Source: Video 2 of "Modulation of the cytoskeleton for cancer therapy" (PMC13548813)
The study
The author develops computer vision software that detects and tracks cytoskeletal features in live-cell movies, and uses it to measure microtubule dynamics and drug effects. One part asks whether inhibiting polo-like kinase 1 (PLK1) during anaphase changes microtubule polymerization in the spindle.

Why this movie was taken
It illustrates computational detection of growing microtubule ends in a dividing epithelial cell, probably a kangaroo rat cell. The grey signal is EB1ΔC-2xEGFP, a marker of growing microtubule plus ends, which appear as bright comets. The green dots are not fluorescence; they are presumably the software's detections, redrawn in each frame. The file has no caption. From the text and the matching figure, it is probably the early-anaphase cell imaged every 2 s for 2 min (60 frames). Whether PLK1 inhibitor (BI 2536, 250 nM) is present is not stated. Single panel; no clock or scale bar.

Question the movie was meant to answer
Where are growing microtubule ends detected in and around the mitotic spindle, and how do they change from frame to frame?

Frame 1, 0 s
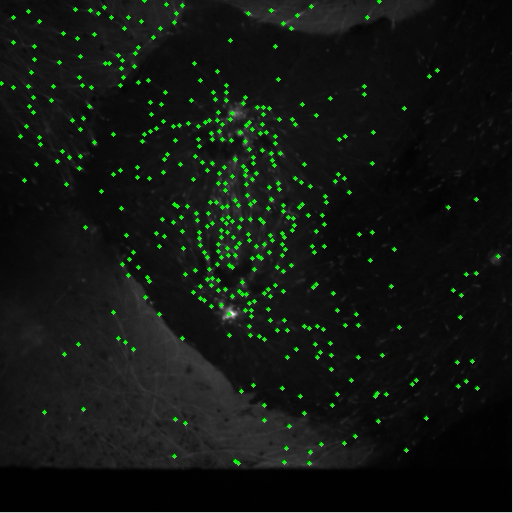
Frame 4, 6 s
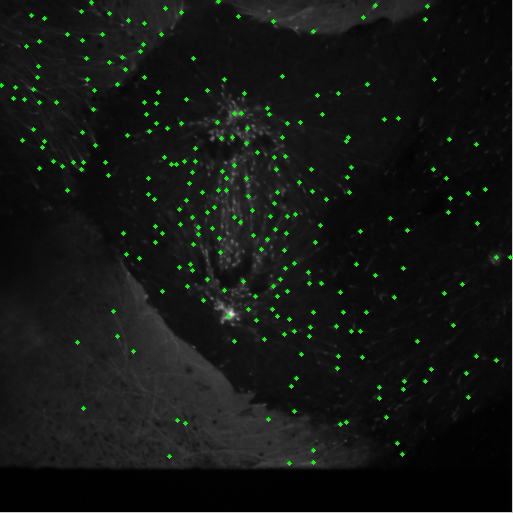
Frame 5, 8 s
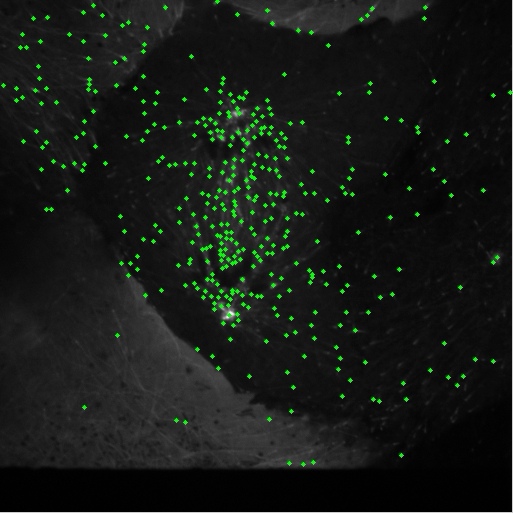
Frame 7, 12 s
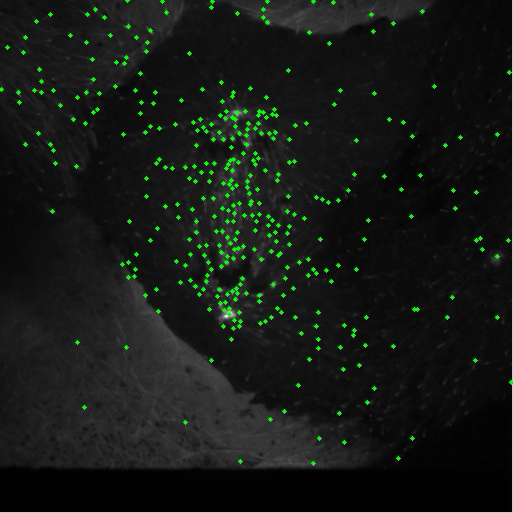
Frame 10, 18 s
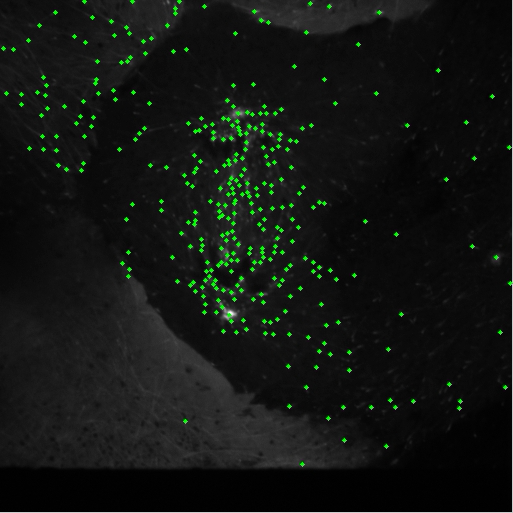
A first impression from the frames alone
The last frame appears to belong just before the first. Seen: detections roughly double between 116 and 118 s in every cell at once. Poles and cell borders return to their 0 s positions, and many isolated ends match the 0 s ends about one growth step nearer their minus ends. Inference: this image was recorded before 0 s and appended at the end, perhaps through circular indexing or file sorting. Read in file order, it would look like a sudden burst of nucleation or rescue, and any growth rate or count using the final interval would be wrong.

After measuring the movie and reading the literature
Last movie frame was actually recorded first
The final image of this one movie of growing microtubule ends in a dividing cell fits about one time step before the first image, so the apparent last-second doubling of detected ends is a frame-order error and not biology.

Raw timestamps, the original file and Figure 6 could not be examined. What follows rests on the pixels of one movie.

The movie shows growing microtubule ends in an anaphase cell and its neighbours, marked by software. Between the last two frames the marks go from 201 to 383. Taken at face value this is a sudden wave of microtubule growth. It is not. Nor is it in every cell, as the first reader wrote: marks rise in 4 of 5 regions and fall from 12 to 8 in the top neighbour. What all 5 regions share is a return to about the frame 1 count.

The slow changes of the preceding two minutes also undo themselves. The upper-left cell border, shifted 2.6 pixels by frame 59, is back within 0.1 pixel of frame 1. With marks masked, frame 60 correlates with frame 1 at 0.969, as true neighbours do, and with frame 59 at 0.878; it is the only 1 of 60 frames whose best match is not beside it in the file.

The decisive test uses the growing ends. A comet moving steadily through two frames predicts its place in a third. Order 60-1-2 holds 106 such comets against 35 by chance, like the genuine 1-2-3 (117 against 33); orders 1-60-2, 1-2-60 and 58-59-60 are at chance. The result holds in 5 of 5 regions. Of all placements around 58 consecutive pairs, only the slot before frame 1 fits well. The step from 60 to 1 is 1.03 times that from 1 to 2 (0.92-1.12), whereas a known double gap gives 1.84, so the separation is one interval. Motion runs outward from the poles, the direction of growth.

Some measurements are weaker. Brightness in frame 60 is nearer frame 2 than frame 1, pole positions wander, the right-field median step is somewhat long, and near-static marks give a small excess for the order 1-2-60 in three regions, which disappears for moving ends.

Why the frame sits last is untested. Circular indexing or file sorting would do it; a decoding fault is less likely, since 0 of 5 other movies wrap.

The paper's text and Methods that I read do not mention it. Whether the Figure 6 tracking used this order is unknown; correcting it changes my own mean step by 0.4%, so a mean speed would hardly move, while a count or rate from the final interval would be wrong. Apart from a dip at frame 4, detections in the true order broadly decline from about 380 to 200. The reader's interpretation holds. This is a data-handling artefact, not a biological finding.

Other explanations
1. Real burst of nucleation or rescue at 118 s. For: total count nearly doubles. Against: counts fall in the top neighbour; borders and poles jump back; 59-60 continuity is at chance while 60-1 is normal. <0.01.
2. Refocus or brightness change at the end. For: detections depend on contrast and display levels vary. Against: cannot place individual comets one growth step behind frame 1. <0.01.
3. Duplicate of an early frame. Against: no frame matches above 0.969, and comets are displaced one normal step. <0.01.
4. Frame 60 belongs between or after frames 1 and 2, or elsewhere. For: small excess of near-static 1-2-60 triplets in 3 of 5 regions. Against: moving triplets at chance, full placement scan. <0.01.
5. A gap longer than one interval. For: right-field median step 2.84 vs 2.22 px. Against: paired ratio 1.03 (0.92-1.12), with the double-gap control at 1.84. About 0.03.
6. Decoder or container wrap. For: file bytes not inspected. Against: 0 of 5 other movies show it. About 0.15; it changes the cause, not the order.

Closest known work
PMC1853238 (Brennan 2007; opened at passages): PLK1 inhibition blocks anaphase B in PtK2 and HeLa cells. Same biological question and BI 2536 dose; no EB1 passage was returned and no frame-order issue.
PMC8500333 (opened at passages): EB1 comets imaged at 30 frames/min in anaphase RPE1 cells; growth slows gradually from metaphase to telophase. Same kind of movie; a gradual slowdown, no terminal burst in the passages read.
PMC11355451 (abstract only): spatial frame alignment, not order.
No paper found reports this frame-order error. What is left as new is only a correction note on one supplementary video.

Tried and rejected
Real burst, refocusing, duplicate and all other placements rejected. Frame 4 (250 marks) tested as a second misplaced frame: triplets 2-3-4, 3-4-5, 4-5-6 have excess 66, 58, 59, so it is in order; its dip is unexplained. The bright spot at the right edge was uninformative (-0.6 px in frame 60, +1.25 in 59), and pole positions wander by a few pixels, so poles alone are weak. In Video 4 the last frame's best match is frame 60 of 83, not 82, but its correlation with 82 (0.983) equals the preceding pairs and exceeds frame 1 (0.973): not a wrap. My first statement that the jump was in every region was wrong and is corrected.

